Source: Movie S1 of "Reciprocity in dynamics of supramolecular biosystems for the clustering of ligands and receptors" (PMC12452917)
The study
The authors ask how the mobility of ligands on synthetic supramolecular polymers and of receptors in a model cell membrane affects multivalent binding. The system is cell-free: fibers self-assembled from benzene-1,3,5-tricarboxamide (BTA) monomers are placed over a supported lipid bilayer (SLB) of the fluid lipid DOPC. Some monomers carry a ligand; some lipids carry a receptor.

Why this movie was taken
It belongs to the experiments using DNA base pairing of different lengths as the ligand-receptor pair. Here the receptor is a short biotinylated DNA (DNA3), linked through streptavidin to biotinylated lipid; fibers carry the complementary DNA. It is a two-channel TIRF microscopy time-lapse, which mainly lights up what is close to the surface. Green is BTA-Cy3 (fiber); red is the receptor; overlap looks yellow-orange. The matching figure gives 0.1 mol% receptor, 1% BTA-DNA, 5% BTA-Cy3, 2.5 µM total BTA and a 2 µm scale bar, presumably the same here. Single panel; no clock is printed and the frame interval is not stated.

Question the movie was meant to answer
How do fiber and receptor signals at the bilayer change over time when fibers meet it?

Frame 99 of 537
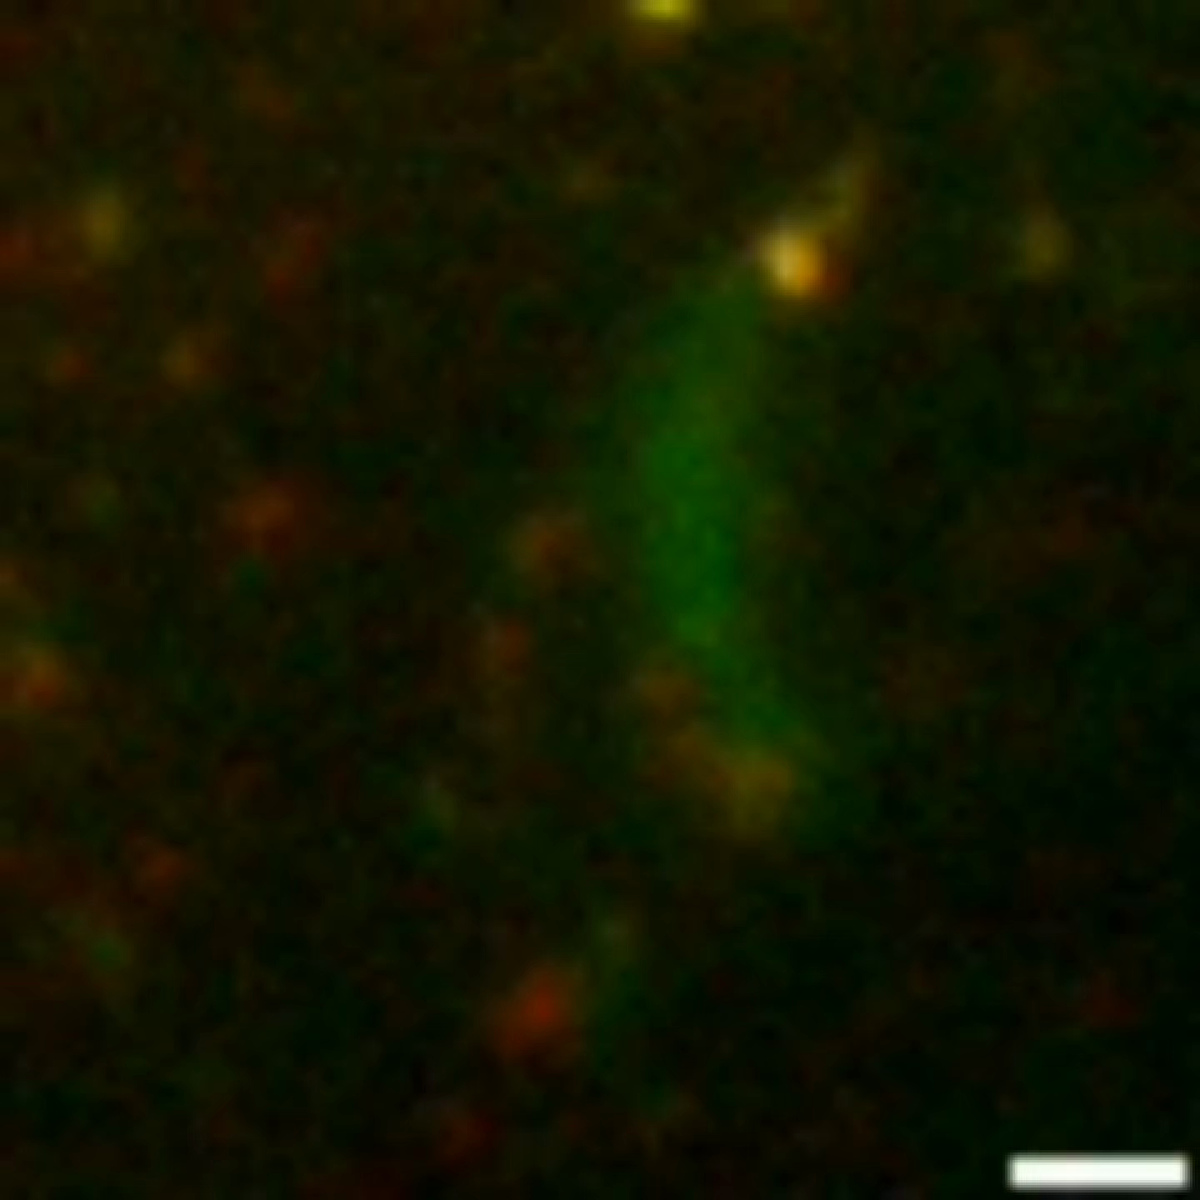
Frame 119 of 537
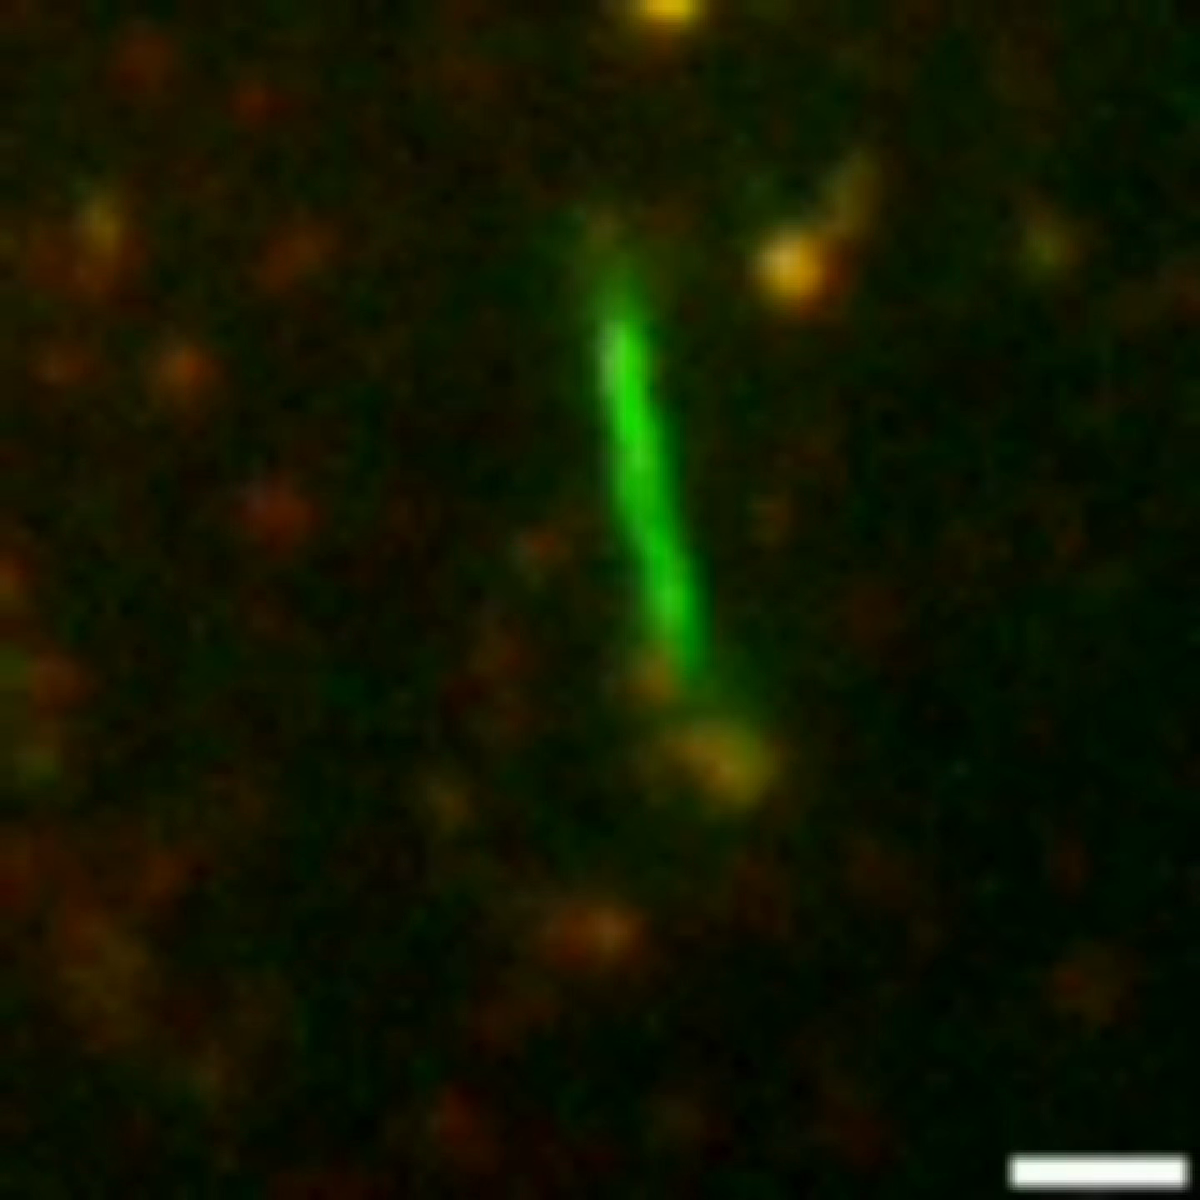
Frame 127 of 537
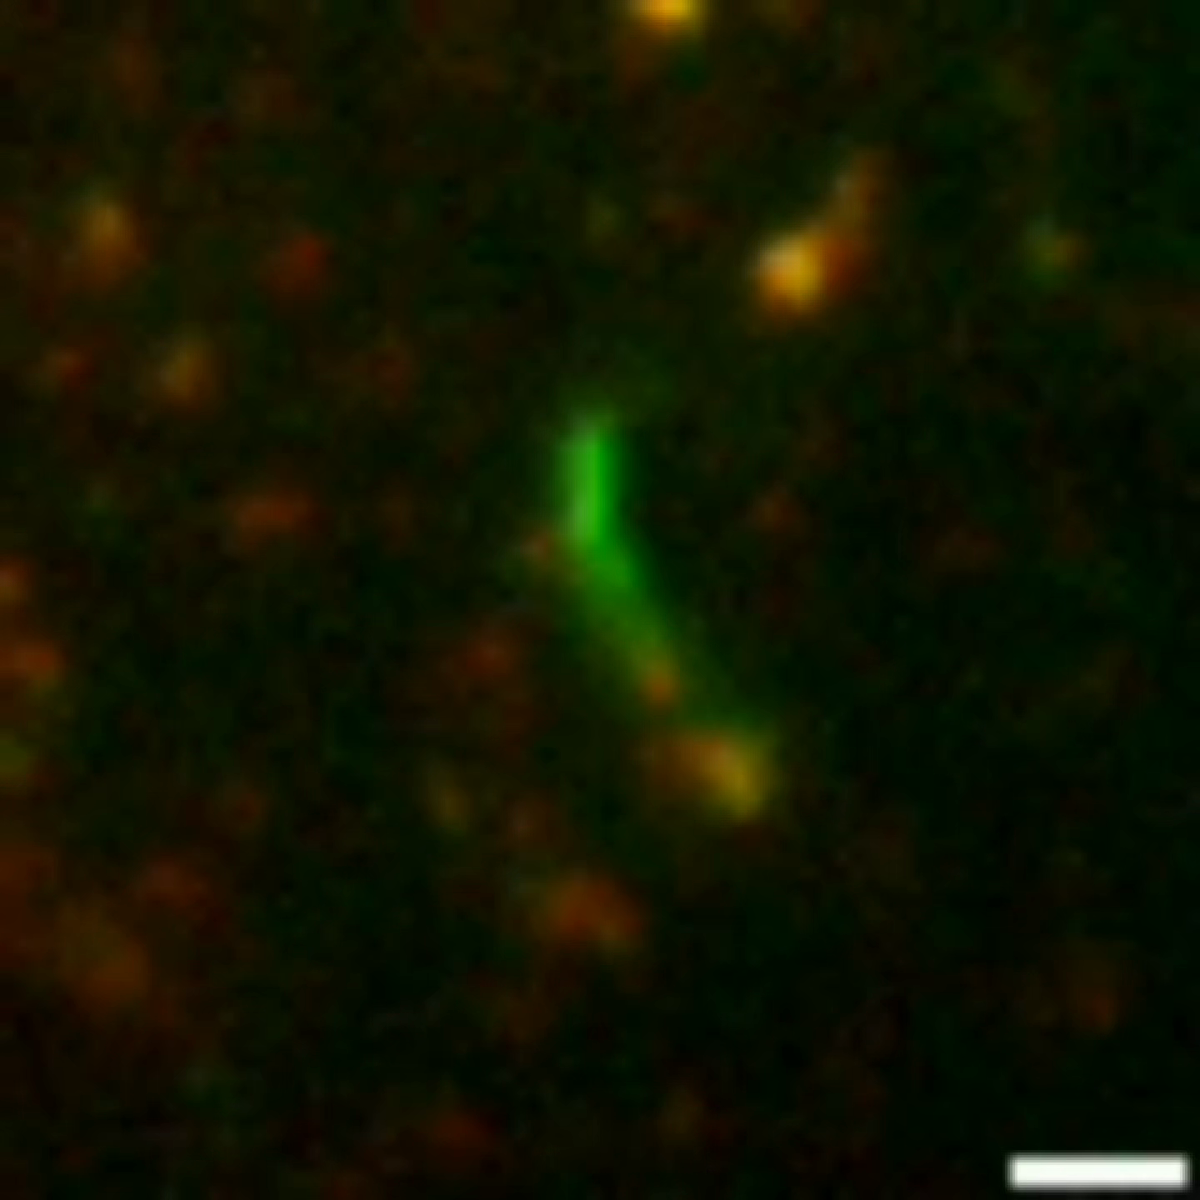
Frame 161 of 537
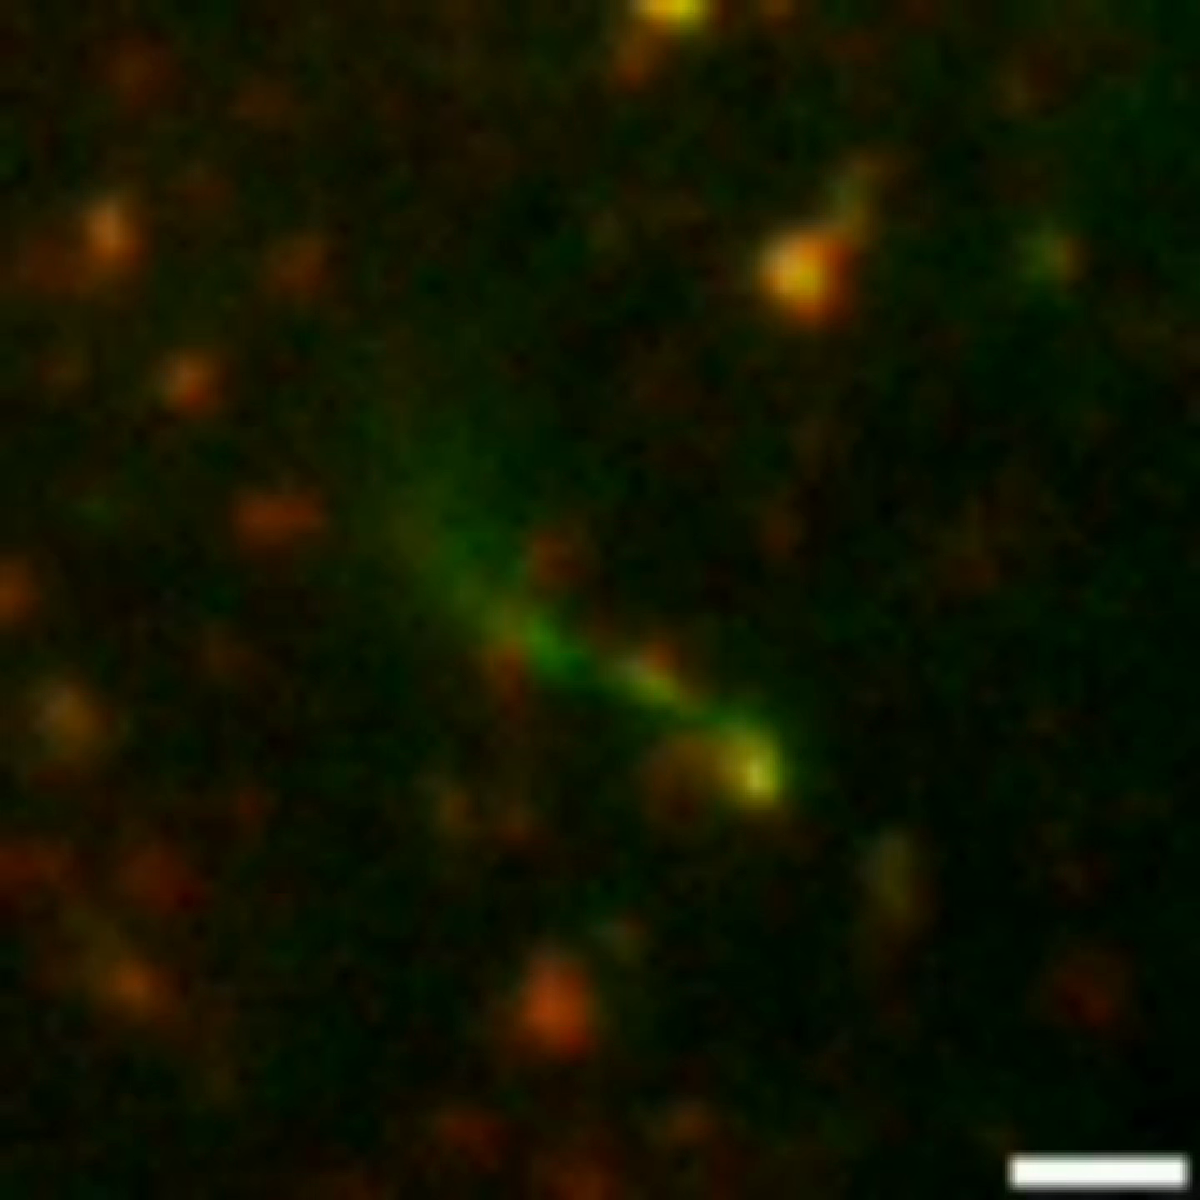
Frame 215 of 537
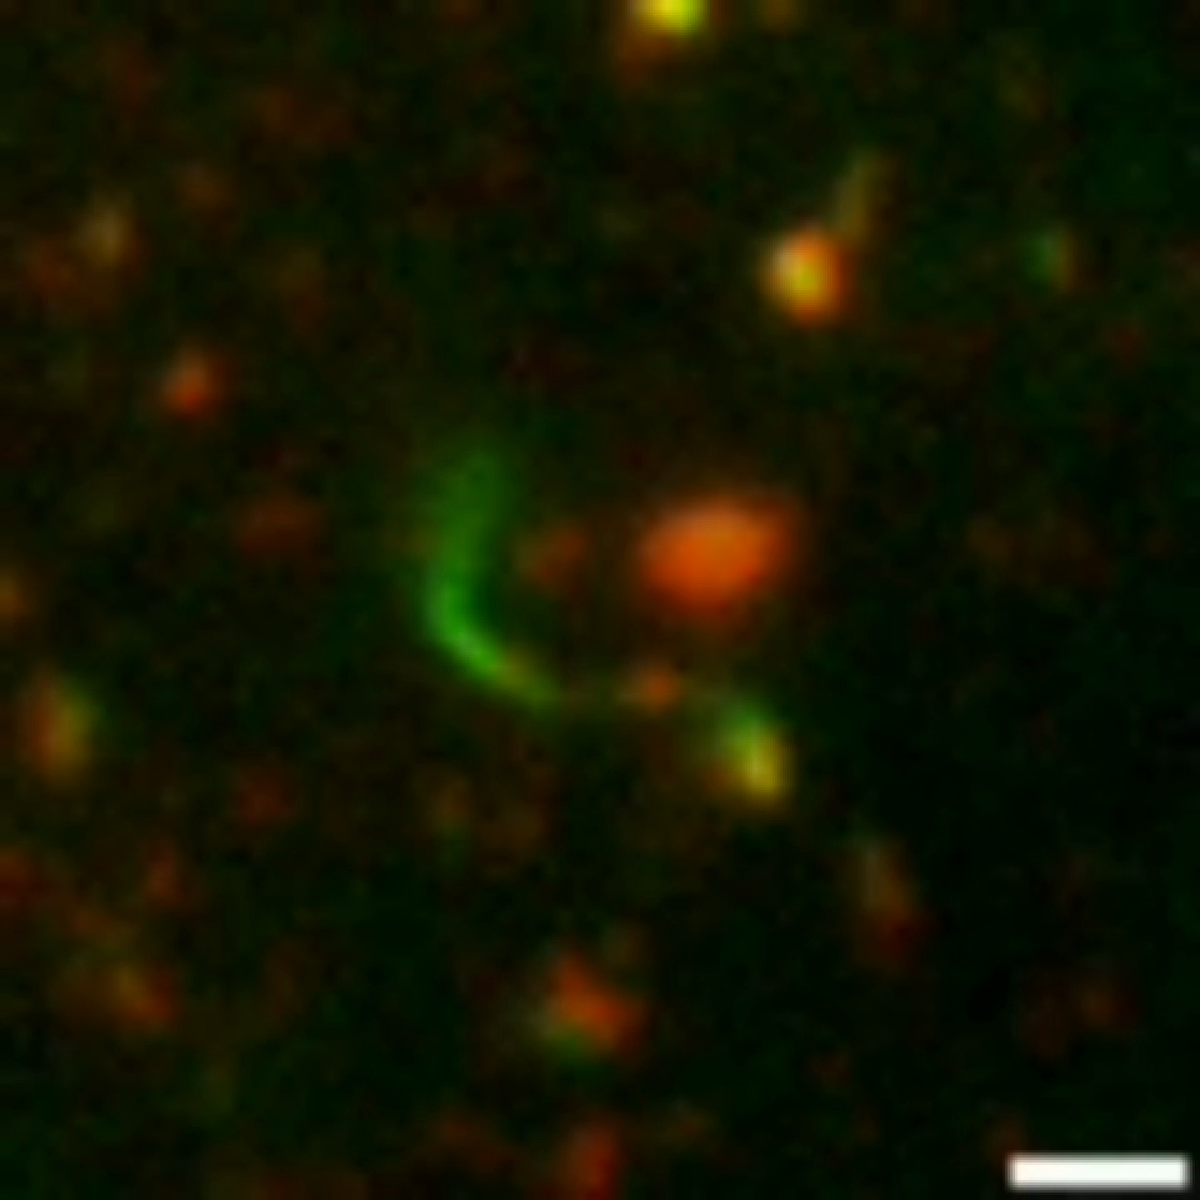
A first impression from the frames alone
The fiber is captured end first and then settles outward in steps, pausing between receptor spots. Seen: one end stays at an existing receptor patch from about frame 100 while the rest lifts and pivots. The inner half takes a fixed S course at about frame 165. Receptor rises at the bend at about frame 274, and the arm stops blurring about ten frames later. The tip gains a faint receptor spot and becomes nearly still by about frame 400. Known: weak multivalent contacts hold only in number, and a bound neighbour keeps the next ligands close. Inference: binding may advance by jumps between discrete anchors, with long waits, rather than by smooth zipping. The waits could be set by receptor clusters arriving or by thermal bending bringing the fiber onto them. This is one fiber, and the order could be coincidence.

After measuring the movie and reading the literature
Fiber sticks at one end, settles in jumps
In the one fiber filmed, one end stuck to a model membrane first and the rest lay down toward the other end in a few abrupt jumps separated by long waits; the paper already shows this order and calls it zipping, and what sets the waits is untested.

This is one fiber in one movie, without a control movie, so cause cannot be tested here. What can be tested is whether the fiber did what the first reader saw. Mostly it did.

After removing slow drift, I followed the fiber along its final 7.9 µm course. It hovers near the bilayer at frames 60-87, and its lower end joins a receptor patch at about frame 97-102, where red was already enriched. The settled front then stays mostly at 1-2.4 µm until frame 162, crosses to about 5 µm within three frames, stays near 5.2-6 µm until about 345, and reaches the tip position at 348-363. Flat levels fit better than smooth curves. A separate measure, how much each stretch changes from frame to frame, agrees for the middle, which becomes quiet by about frame 176. It corrects the end of the story: the outer arm becomes quiet only at about frame 400.

The proposed link to receptors is weaker. At the bend, red jumps in a single frame, 274, one of only two such steps on the fiber, and the arm comes into focus at 284. Yet a random frame has a 20% chance of being followed that soon by such a brightening, and an equal one at 246-252 had no receptor step. The arm also keeps swaying sideways by about 100 nm long after. At the tip, receptor rises with the fiber, not before it. Past the captured stretch, the path does not lie on pre-existing red spots significantly more than random curves do. A stiff arm that pivots and drops like a rod would also give waits and jumps. Compression distorts red beside bright green, so faint red should not be trusted.

The source paper already reports the core. Its text describes initial and then successive binding, called zipping. Fig. 4 and Fig. S32 are frames of this movie, and the Fig. 4 arrows run from end to bend to tip; Fig. S33 adds a second fiber. Figs. S30, S31, 2 and 3 contain no kinetics along a DNA-bound fiber. The group's earlier work saw fibers held by one extremity on red blood cells.

What remains is a modest refinement: for this fiber, measured waits and jumps, about 17 s and nearly a minute if figure times are matched to frames by eye. Whether receptor patches set those waits needs kymographs of many fibers and non-complementary DNA.

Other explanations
1. Geometry: stiff arm segments pivot and drop as rods, with waits set by thermal search and holding points unrelated to the visible red spots, including non-specific sticking. For: weak p values beyond the captured end; tip red does not lead; arm brightening at 246-252 without a red step; no control movie. Against: red already under the captured end; spot at 4 µm taken up by the fiber. About 40%, not separable here.

2. Smooth zipping that only looks stepped, because a rotating stiff segment meets the final contour all at once. For: the front measure favours jumps. Against: the motion measure also drops abruptly; empty 3.2-4.8 µm range; flat-level fit. About 10%.

3. Red on the fiber from colour compression or Cy3 bleed-through. For: paired light and dark red edges. Against at the bend: green 136 with red 20 at frame 255, green 135 with red 52 at 274; separate red panels show the line at 137 and 156 s. Unlikely for the bend, possible for part of the tip signal.

4. Drift, focus change or splice. Against: drift removed; no jumps in frame difference; inner segments unchanged while the arm changes. Unlikely.

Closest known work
PMC12452917 (opened, source; nearest): same fiber, same order end, bend, tip, named zipping. Left as new: only the measured waits and jumps of this one fiber, and the bend receptor step.
PMC7540258 (passages opened; same group, BTA-benzoxaborole fibers on red blood cells): fibers held by one extremity while the other moves, bound portions alternating with unbound. Different ligand and surface; no progressive settling in the passages read.
PMC3828148 (passages opened; SV40 on GM1 bilayers): stable binding needs about 4 receptors and is helped by receptor diffusion. Same principle; sphere, mainly simulation.
PMC6354740 (passages opened): E. coli rocking by transient binding on a bilayer; cites earlier rods anchoring by one end. No receptor channel.
PMC4830621 (seen in search only): nucleation and zipping of DNA strands, another scale.

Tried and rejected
Against the reading: (1) receptor step causing the arm to settle: 20% chance level, an equal brightening without a step, arm still swaying for over 100 frames. (2) Red preceding settling at every site: supported at the captured end, visible but not significant near 4 µm, in order at the bend, fails at the tip. (3) Path on red spots better than random curves: not significant past the captured stretch (0.08-0.13), nor for the arm before landing (0.07 on mean, 0.20 on maximum). (4) Tip arrival as immobilization: rejected, motion falls only at about 400.
Method: a first coarse search for red steps missed the bend, so its count was discarded; the fine search finds it, giving 12-18 candidate events in the field depending on threshold, many from the mobile red aggregate. Drift, duplicates and codec cycle rejected as causes.

